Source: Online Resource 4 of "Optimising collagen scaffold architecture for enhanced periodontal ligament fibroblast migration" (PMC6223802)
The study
The authors make freeze-dried, cross-linked type I collagen scaffolds differing in pore size, percolation diameter (the characteristic size of transport pathways through the pores) and pore wall alignment, and test how human periodontal ligament fibroblasts behave in them.

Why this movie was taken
It is one of six time-lapse movies used for manual tracking of single cells. Primary fibroblasts stably labelled with a red fluorescent lentivirus (red) were seeded on a scaffold and left overnight; the scaffold was turned over so that its seeded surface faced the glass. The grey image appears to be bright field, which shows the collagen pore walls. Single panel, labelled "Scaffold 2a"; the paper does not use this label, so which scaffold type and imaging plane it shows is unsure. Frames are 2 h apart; the printed clock runs from 0 to 46 h (the paper states a 42 h period). Cells can leave the focal plane. Scale bar 100 µm.

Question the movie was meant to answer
How do individual fibroblasts move within the seeding plane of this scaffold, and how does this relate to the local pore structure?

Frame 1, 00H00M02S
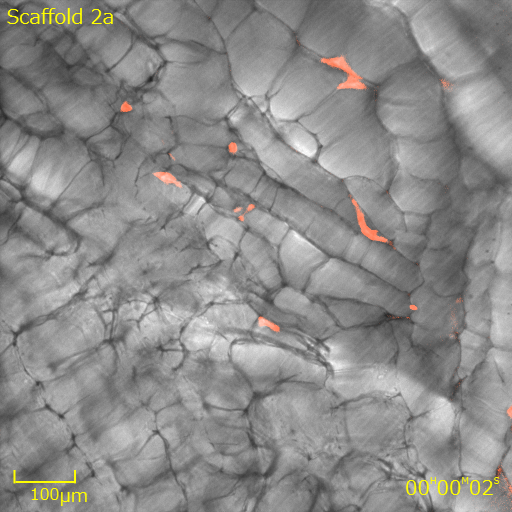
Periodontal ligament fibroblasts, which in the body anchor tooth to bone by building and tensioning collagen, have settled overnight in a foam of cross-linked type I collagen. Thin walls, seen edge-on as dark lines, divide it into pores from a few tens of µm to over 100 µm across, some stretched into parallel, channel-like rows. Fibroblasts generally bind collagen through integrins, extend actin-driven protrusions, and use actomyosin contraction to pull the body forward and release the rear. Because an open pore offers little to grip, the walls probably act as tracks and their junctions as decision points. Tracking single cells will test whether that architecture steers or limits movement.

At the start, the population is sparse and at mixed stages of attachment. One cell, roughly 100 µm long, is stretched and bent along a pore wall, while another is spread into broad ends joined by a narrower waist beside a wall, its shape suggesting several anchorage sites, although two touching cells are possible. Shorter spindles lie near walls in the central region. Compact bodies about 15 µm across may be poorly spread cells, or cells seen end-on as they cross the plane; the smallest pieces could be fragments or processes. Faint speckled signal probably comes from cells out of focus. One frame cannot show who is migrating.

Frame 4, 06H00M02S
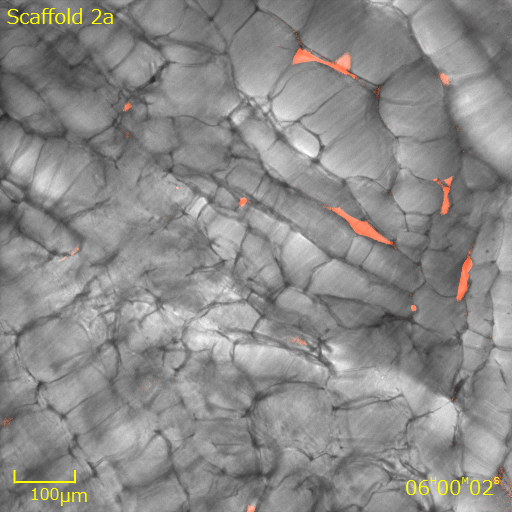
The fibroblasts are repositioning their grip on the walls, and most of the change is re-anchoring rather than travel. The long bent cell keeps its lower tip at a wall junction while its other end forks, sending a new arm along the channel and losing the one along the branching wall. It ends up straight, aligned with the channel and about 40% longer. Probably new adhesions matured on one track while actomyosin tension pulled the other arm free.

The broad-ended cell first sends a thin process toward the junction on one side by 2 h, reaches the junction on the other side by 4 h, then withdraws that end as the first widens. Both junctions seem to be tested before one is chosen. A flap across the wall could be a lamella or a second cell.

Toward the right, two cells spread by 2 h where only speckle was visible, supporting the out-of-focus reading. The one at the edge lengthens, then shifts about 60 µm along its wall in the last 2 h, which is true translocation. Other spindles fade or reappear, probably moving in depth, while two compact cells stay put.

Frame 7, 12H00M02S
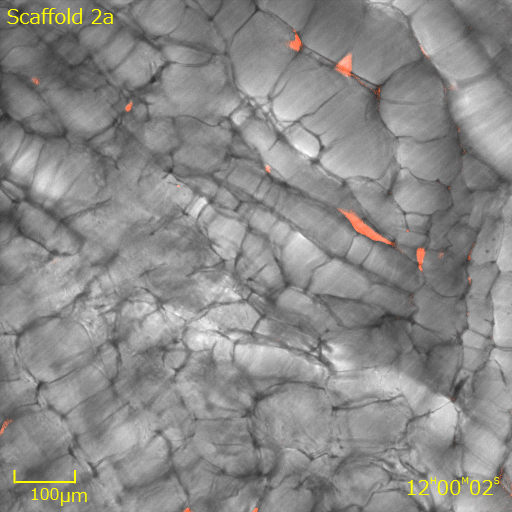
The fibroblasts are now mostly passing through the imaged plane, so fewer in-focus cells by 12 h probably reflects travel in depth rather than loss. A cell near the lower centre comes into focus, stretches along a wall, compacts, then vanishes over successive frames. Detachment could look similar.

Toward the right, the two elongated cells give way by 8 h to a branched cell bridging wall junctions, with two smaller bodies on nearby walls. Only one remains clear at 12 h. Identities are uncertain across 2 h gaps.

The long cell keeps its lower tip at the same junction, a stable anchorage. A slender process or second cell lies beyond its upper end at 8 h, and a separate spindle sits about 70 µm farther along that wall at 10 h. If they are the same, the wall is guiding migration.

The broad-ended cell's waist disappears, leaving one body shifting to a junction while the flap stays put, favouring two cells. Of the two static compact cells, one has since left its position.

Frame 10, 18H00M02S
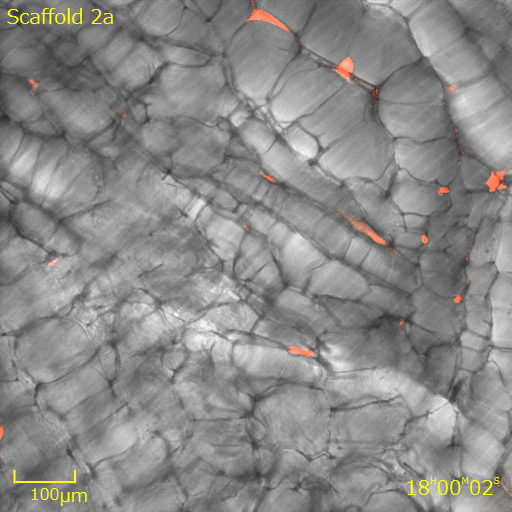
The fibroblasts now show wall-guided migration clearly. The upper cell, compact at a wall junction at 12 h, elongates by 14 h, stretches along the pore's curved edge by 16 h, and by 18 h has its body about 60 µm away with its front forking at the next junction and its rear tapering back toward the old one. Probably its front gripped the new stretch of wall before actomyosin contraction hauled the body forward, with rear adhesions releasing last. Specks at the old junction do not mark its trail, because they were there before the cell arrived. The flap it left behind rounds slightly but stays put, making two separate cells much more likely.

Cells also enter the plane: one comes into view near the lower centre and elongates along a wall, while at the right edge a broad cell, perhaps two, becomes a branched body at a junction. This supports travel in depth over loss. The long cell keeps its lower anchorage as its upper end blurs, probably tilting out of focus. Beside it, three small bodies at 16 h cannot be matched reliably at 18 h.

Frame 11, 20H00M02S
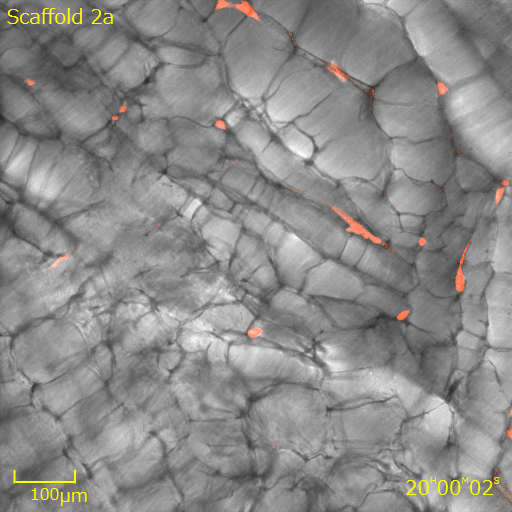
The fibroblasts keep moving along the walls, and some now show protrusion and body movement as separate steps. On the right, the compact cell becomes a teardrop almost 100 µm long, with its body about 30 µm nearer the beaded signal seen above it at 18 h. A continuous process now follows that line, so it was probably a leading arm already extended partly out of focus, with contraction drawing the body after it.

The upper cell advances roughly another 40 µm relative to the walls and broadens at the next junction. A short beaded tail behind it cuts straight across the wall's curve, as a rear process under tension would, which fits late rear release. The flap it left behind dims and loses its domed outline, so it has either flattened onto its wall or moved its free edge out of focus. The long cell keeps its lower anchorage, but sprouts a side arm and regains a sharp upper end, supporting movement in depth.

Near the lower centre, a spindle is replaced by a compact cell about 75 µm away: possibly rapid travel and rounding, possibly a different cell. The branched right-edge body narrows along a wall, with a separate fragment or neighbour at the junction.

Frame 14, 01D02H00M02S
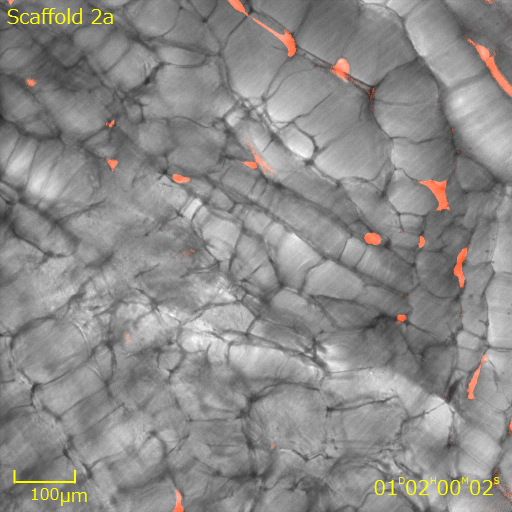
The fibroblasts now test routes and turn back, so a wall seems to set a cell's line of travel more than its direction. The upper cell is mostly beyond the field's edge at 22 h. At 24 h it is three-pointed at the far junction, with one arm already reaching back along its old wall, and by 26 h a cell, probably the same one, stretches along that route and broadens at the junction it had left. On the right, the teardrop cell lengthens, arches toward a farther junction by 24 h, then shortens with its body back near its start. Protrusions apparently need firm adhesions to convert reach into travel.

The long cell withdraws its upper arm and sends a thin process past its lower junction by 24 h. By 26 h it is a compact oval, so that long-lived anchorage was not permanent. Loss of adhesion could explain this, as could mitotic rounding; later frames should distinguish them.

Beyond the bright channel, where only blurred pieces lay at 22–24 h, a cell over 110 µm long stretches along the wall by 26 h. A three-pointed cell also appears between junctions, probably rising into focus. Another enters from the lower right edge and narrows along a wall, while one compact cell stays put.

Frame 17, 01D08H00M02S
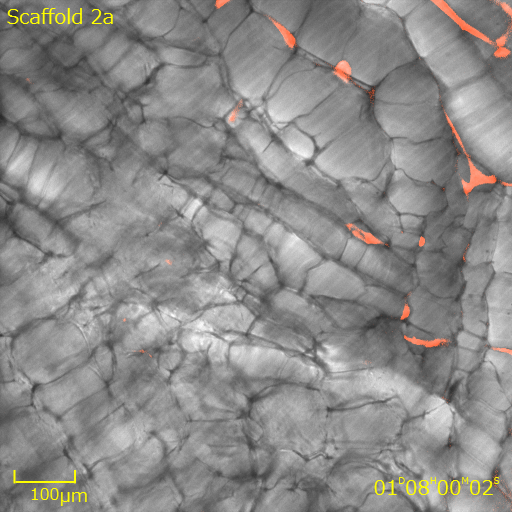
The fibroblasts keep extending between junctions, but bodies follow only sometimes. The three-pointed cell sends an arm along a wall to the next junction by 28 h and still holds it at 30 h, when a smaller body occupies a neighbouring junction. By 32 h the three-pointed body has gone, and a larger branched cell fills that neighbouring site, about 70 µm away, with an arm reaching along the channel wall. Contraction may have hauled the original cell across, or the smaller one, possibly the spindle that climbed toward it at 28 h, may have spread there.

The long cell's compaction was probably loss of grip, not mitosis: it re-elongates by 28 h, thins, and forms one broad spindle at 32 h, with no clear daughter pair. Beyond the bright channel, the longest body lengthens to at least 150 µm, running off the field at one end and meeting two lobes, perhaps neighbours, at the other.

A blurred central cell shifts roughly 50 µm in 2 h, then slows near a wall cluster. The upper cell withdraws its trailing process and holds its junction, and the flap cell barely changes. On the left, a speckled patch at 28 h sharpens into a spread cell at 30 h and is almost gone by 32 h, probably crossing the plane.

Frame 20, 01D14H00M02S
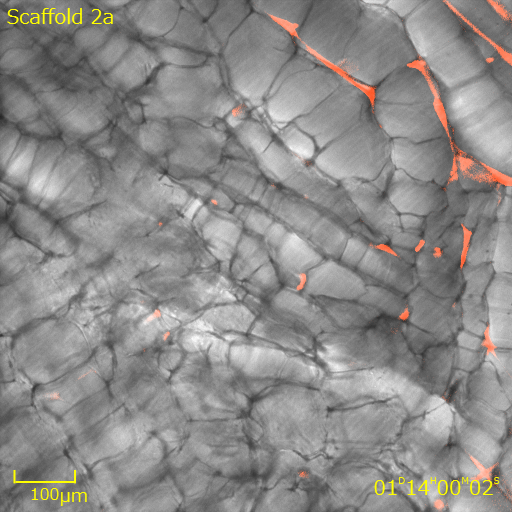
The fibroblasts now spread over long stretches of wall, some reaching from one junction to the next. On the right, the large branched body resolves by 34 h into a spindle on the channel wall and separate bodies at the junction and right edge. It was therefore probably several touching cells, which weakens my earlier idea that one cell was hauled across; division seems less likely without visible rounding, though 2 h gaps could hide it. The spindle climbs the wall through 36 h, and by 38 h a cell reaches about 160 µm, broadening at the far junction, while a thin sheet webs the corner below, probably anchored to both walls.

The upper cell finally commits: it extends to the flap cell by 36 h, and a continuous process reaches the next junction by 38 h. The flap fades to specks, so it may have flattened into this line, making it two cells end to end.

The long cell, followed since the start, is gone from its site by 34 h, through travel in depth or detachment. A short spindle lies just past its old lower anchorage at 38 h, but cannot be identified with it. Other short spindles come and go among the smaller pores, while one compact cell stays anchored.

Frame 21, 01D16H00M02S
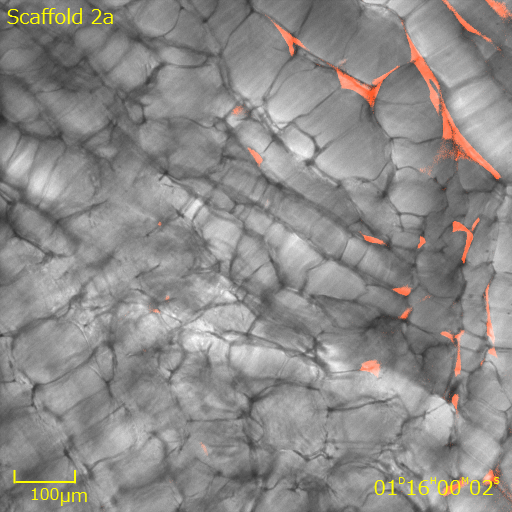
The fibroblasts now fork where the walls fork, gripping several branches at once. The line joining the upper cell to the flap cell's site thins to little more than a thread, leaving a pointed body at each of two junctions, which supports two cells end to end. The lower one spans a pore corner with a concave edge, as in a cell under tension between anchors, and sends an arm about 50 µm along the wall toward the channel.

On that channel wall, signal runs almost unbroken for about 300 µm, so probably two or more cells lie in line or overlap. Its upper end has passed the junction by roughly 70 µm, while the sheet in the corner below is gone and diffuse speckle lies nearby, consistent with retraction or a move out of focus.

Among the smaller pores, one spindle sprouts a branched end, another lengthens to about 100 µm, and a forked cell appears, probably from another depth. One compact cell still holds its place.

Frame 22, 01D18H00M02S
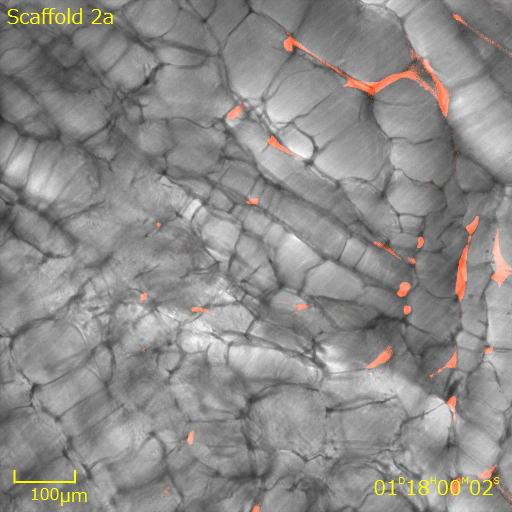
The fibroblasts now join around a pore while abandoning a long stretch of channel wall. The lower cell of the upper pair extends its arm along the pore's curved edge to the channel wall, where its signal meets another cell's. The wall has probably guided it into contact; overlap in the image cannot prove adhesion between them. The upper partner withdraws its outer arm as the connecting thread thickens, suggesting renewed spreading towards its neighbour.

On the channel wall, the 300 µm line shrinks to about 120 µm. Specks remain along the vacated wall, but specks lay there long before this cell did, so they do not show retraction fibres. Loss of the lower 130 µm could be one cell contracting, or a second leaving focus or moving past the junction. A broad new body lies beyond it, but the spindle that had lengthened below could equally have climbed there.

Among the smaller pores, the forked cell gives way to two bodies joined by a narrow waist, about 140 µm long, perhaps one cell or two touching. Two neighbouring cells round up, from loss of grip or possibly before division. A broad cell near the lower centre stretches from about 30 to 50 µm, while the compact cell does not change.

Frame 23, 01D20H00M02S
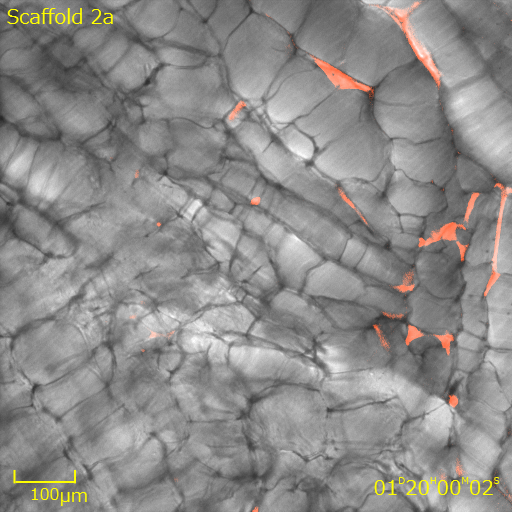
The fibroblasts break the contact they had just made and pull back to separate anchors, so the meeting across the pore was brief. The arm along the curved edge is gone. The upper pair's site holds one broad, triangular body about 110 µm long, with no cell left at its abandoned outer junction. This fits one contracted cell as well as two overlapping ones, so it weakens my two-cell reading. The channel-wall cell draws its rear up by about 50 µm while its front advances farther and forks at the next junction, gripping both branches.

Toward the right, the vertical line gives way to a short rod beside a branched body reaching across to another wall, possibly including the small cell that sat there. The right-edge cell stretches to about 180 µm between junctions.

Near the two rounded cells, one site now holds a flattened crescent, suggesting respreading rather than division. Two corner-spanning bodies lie below, one of them perhaps the spindle that lay about 40 µm lower, while several spindles among the small pores disappear, probably in depth.

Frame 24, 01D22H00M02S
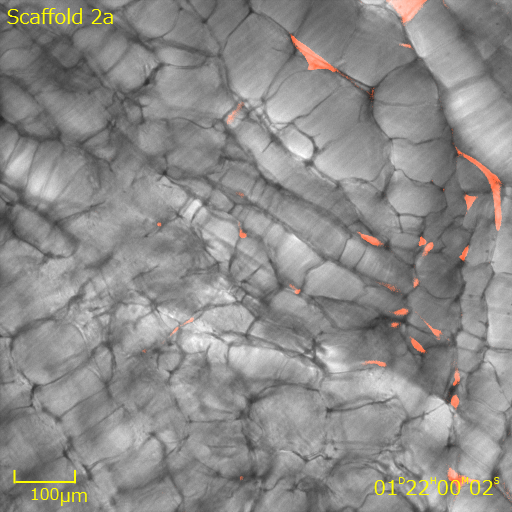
The fibroblasts end the record committing to moves along the walls. The right-edge cell turns a corner: its upper end extends around the junction and about 85 µm along the wall toward the channel, while its lower end withdraws about 100 µm. Front adhesions probably held as actomyosin pulled in the rear. The channel-wall cell climbs on, its rear rising about 120 µm as its front leaves the imaged field.

The triangular body moves back about 55 µm to the outer junction it had abandoned. A beaded line still runs to its last anchor, but the same line was there before this body, from about 8 to 36 h, so it need not be a fresh trail. Moving as one unit, the body favours a single cell at this stage, though two overlapping cells remain possible.

Among the small pores, the branched body gives way to separate pieces, one exactly where the compact cell had sat, so that cell probably never left. A second body appears about 40 µm above a rounded cell near the lower right; division is possible, but the rounded cell is barely smaller, so arrival from another depth fits better. Walls set the paths, while direction stays reversible.

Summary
Periodontal ligament fibroblasts use this collagen foam as a network of tracks. They stretch along pore walls, anchor at junctions and probably use actomyosin contraction to bring the body after the front. From 0 to 6 h they mostly re-anchored. Between 12 and 18 h the upper cell showed the cycle clearly, elongating along a curved wall and moving its body about 60 µm with its rear tapering behind. From 20 to 32 h extension often failed to become travel: arms withdrew, one cell turned back, and the long cell compacted at 26 h, respread, then left its site by 34 h. By 38–40 h cells spanned or lined up along long stretches of wall, with signal continuous for about 300 µm. Apparent contact across a pore at 42 h was gone by 44 h. By 46 h one cell had turned a junction and another had drawn its rear about 120 µm along the channel wall as it left the field. Throughout, cells appeared and vanished, most likely by changing depth.

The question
The movie answers this partly. Fibroblasts move intermittently, mostly along walls, and pause, fork or reverse at junctions. Clear moves covered about 30–100 µm in 2 h, while one compact cell held its site for most of the record. Wall guidance is best seen at 12–18 h, 36–40 h and 44–46 h; reversal is seen at 24–26 h and 44–46 h. Cells beside large pores and the channel often became long, reaching 150 µm or more, while those among small pores mostly looked shorter and more local, but tilt or depth could shorten them too. Two-hour gaps, touching cells and loss of focus prevent reliable long tracks. One scaffold of unsure type cannot separate pore size, percolation diameter and wall alignment.

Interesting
1. The upper cell, or what is probably the same cell, returned to junctions it had left, at 26 h and 46 h. Faint specks sat at both of its junctions at 0 h, before it reached either. At the inner junction they strengthened when a cell end touched it at 4 h, then persisted for over 30 h. Cell remnants or deposited matrix might favour reuse, but a neighbour's thin process could give the same signal, or few walls may simply be available. Confidence is low. Membrane and fibronectin labels, with faster imaging, would test whether marked routes are preferred.

2. In-focus bodies among the small pores on the right rose from about 2–7 through 36 h to 12–16 by 40–46 h, while the lower left never held more than 4. Local trapping, division or arrival from depth could each explain this. The pattern is clear, its cause is not, and some bodies are fragments. Z-stacks with a nuclear label and a division marker would separate them.

3. The walls hardly deformed. Averaged over regions about 100 µm across, they shifted together to within a few µm, including a step of about 7 µm across the whole field at 18–20 h, and regions with long cells moved no differently from nearly empty ones. That points to drift and slow focus change rather than traction, and to walls stiff enough to resist large-scale pulling; smaller local pulls would be missed. In cross-linked collagen gels, single migrating cells also remodel fibres less and keep direction less well (PMC8956187), which may relate to the frequent reversals here. Confidence is moderate. A cell-free scaffold, and wall tracking with and without blebbistatin, would test it.

